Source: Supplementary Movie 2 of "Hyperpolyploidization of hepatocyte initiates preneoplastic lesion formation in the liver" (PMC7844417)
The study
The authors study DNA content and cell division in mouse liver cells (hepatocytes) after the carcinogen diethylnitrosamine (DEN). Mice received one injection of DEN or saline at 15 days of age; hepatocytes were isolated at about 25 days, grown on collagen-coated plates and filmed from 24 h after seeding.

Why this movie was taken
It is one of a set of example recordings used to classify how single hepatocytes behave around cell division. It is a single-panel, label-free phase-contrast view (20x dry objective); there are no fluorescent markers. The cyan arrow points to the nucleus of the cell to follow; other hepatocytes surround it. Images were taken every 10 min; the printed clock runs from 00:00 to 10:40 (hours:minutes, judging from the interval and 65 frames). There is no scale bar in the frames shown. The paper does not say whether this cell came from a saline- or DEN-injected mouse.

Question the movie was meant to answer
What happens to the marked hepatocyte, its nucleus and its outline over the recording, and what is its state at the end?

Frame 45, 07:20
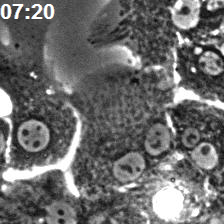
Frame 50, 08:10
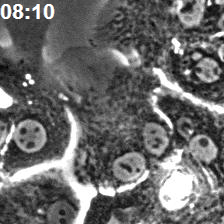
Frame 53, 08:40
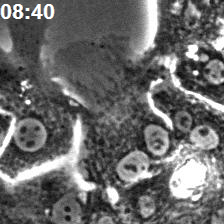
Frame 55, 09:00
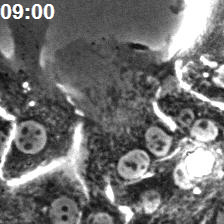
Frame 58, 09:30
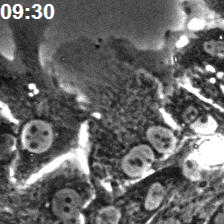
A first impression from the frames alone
A non-dividing neighbour's nucleus rotates by roughly a quarter turn, then partly turns back. Seen: four nucleoli of different sizes form a fixed pattern that serves as a compass. From 05:50 to about 07:50 the pattern turns little. From about 08:10 the large upper-left nucleolus moves to the top and then just past it, while the large bottom one moves to the left. The whole pattern turns together by roughly 90 degrees by eye up to 10:20, fastest between 09:40 and 10:20, then returns by perhaps 20 degrees at 10:40. The notes call this nucleus unchanged. Established: nuclei of cultured cells can rotate through dynein-microtubule and actin forces. Inference: the turn begins while the nucleus lies against its left border and speeds up as that border fades and the right-hand junction hooks over, so an off-centre cytoskeletal pull from contact remodelling may drive it. The marked cell's lower nucleus also turns upright at this time, so changes in sheet tension could act on both.

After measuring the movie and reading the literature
A resting liver cell's nucleus turns a quarter
In one cultured mouse liver cell that is not dividing, the round nucleus turns as a nearly rigid body by about 104 degrees clockwise in three hours and then back by about 22 degrees, while the cell around it does not turn with it.

What is missing comes first. The cause of the turn is untested: the movie has no labels or inhibitors, the left border was not measured, and there is one large turn in this movie to compare with border changes.

The cell to the left of the marked hepatocyte does not divide, and its round nucleus carries four nucleoli that serve as a compass. All four were found in 30 of 30 frames and fitted to one rotation. From about 07:40 the pattern turns clockwise, pauses from 08:10 to 08:40, resumes, and covers 53 degrees between 09:50 and 10:20, reaching 104 degrees. It then turns back by 22. One rotation explains all four nucleoli to about one pixel, and an independent correlation gives 100 degrees. Spacing changes after 09:50 show that a small tilt or deformation is mixed in. The observation holds, with an earlier start and an earlier peak speed.

The nucleus turns within its cell. The nucleus below keeps its axis within about 16 degrees. The cell's lower border tilts 24 degrees the other way. The surrounding cytoplasmic texture moves only 4-6 degrees during the 30-degree step, in a test that recovers an imposed 30-degree turn; a fixed optical halo could lower that value.

The proposed drive by contact remodelling is weaker. The lower border stops tilting before most of the burst, and step-by-step rates are uncorrelated. The left border does loosen just before the burst, so a permissive role remains possible. The marked cell's lower nucleus turns at the same time but the opposite way: one coincidence, which excludes a common rotation but not a local shear.

In Movies 3 and 4, 1 of 5 tracked nuclei made a comparable turn (about 105-110 degrees, Movie 4), while its sibling in the same cell and three others turned by about 20-33 degrees at most. Large turns therefore recur but are not the rule among the few nuclei counted. Movies 1 and 5 were only viewed.

The paper does not report it in the text and figures examined: Fig. 1, Fig. 5 and Supplementary Fig. 1f-k, plus keyword searches of the supplements. The nearest paper opened describes persistent clockwise nuclear rotation with cytoplasmic flow in isolated Caco-2 cells at about 50 degrees per hour. What is left as new is the primary hepatocyte among neighbours, with intermittent and reversible turning; only one search addressed hepatocytes.

I conclude that this is ordinary interphase nuclear rotation, well measured in one cell, of low novelty. Tracking all clear nuclei through the full 150-hour recordings would show whether bursts follow border loosening more often than chance.

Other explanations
1. Contact remodelling drives the turn (first reader): about 10%. The decisive test, border release compared with turning over many cells, could not be run; n = 1. For: the left border loosens at about frames 56-61, just before the burst (by eye). Against: the lower border has stopped tilting by frames 58-60, yet the nucleus turns another 63 deg in frames 58-63 while the border changes by -2; it tilts the opposite way; step rates are uncorrelated (Spearman 0.22, p 0.35, n 20 steps). The left border was not measured.
2. Whole cell, sheet or field turning: under 3%.
3. Out-of-plane roll or independent nucleolar drift as the main cause: under 5%; a minor tilt is likely. Untestable in 3D here.
4. Focus or tracking artefact: under 2%; two methods agree and it is visible by eye.
5. A shared tension also turning the marked cell's lower nucleus: under 10%. That nucleus does turn at the same time (nucleolar bar 13 deg at frame 59, -48 at 65), but the opposite way, while the nucleus below stays still. This excludes one common rotation, not a local shear.

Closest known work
Nearest opened: PMC12387757 (eLife 2025, passages read). Nuclei of isolated Caco-2 epithelial cells rotate clockwise at about 50 deg/h with the surrounding cytoplasm, driven by actomyosin. Same: in-plane turning of an interphase epithelial nucleus, measured by nuclear landmarks, at similar speed (here about 35 deg/h on average over 07:20-10:20). Different: theirs is persistent, never counterclockwise, in isolated cells and with cytoplasmic circulation; here it is intermittent, reverses, sits among neighbours in a primary hepatocyte, and the perinuclear texture does not follow.
PMC6237597 (opened): mentions nuclear rotation in confluent Caco-2 sheets; the passages read give no angles.
Levy and Holzbaur 2008 and Kumar et al. 2014 (fibroblasts) are recalled leads, not found or opened.
Left as new: only the cell type and setting. The one hepatocyte-specific search found no report, which is weak evidence of absence.

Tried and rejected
- First tracking of the lower neighbour's nucleus was seeded off-centre and gave false rotations; replaced by a check, checked by eye.
- The first ring test gave +4 deg net, +16 at most, but included bright borders; replaced by the masked test with a positive control.
- Daughter shape axes jump with segmentation, so only the lower daughter's nucleolar bar is used. The polar tracker gives the upper daughter about -51 deg, but earlier and without a reliable nucleolar axis; the small nucleus of the binucleate neighbour wanders by up to about -42 deg (not verified).
- Rotation before frame 36 was not measured: nucleoli poorly seen.

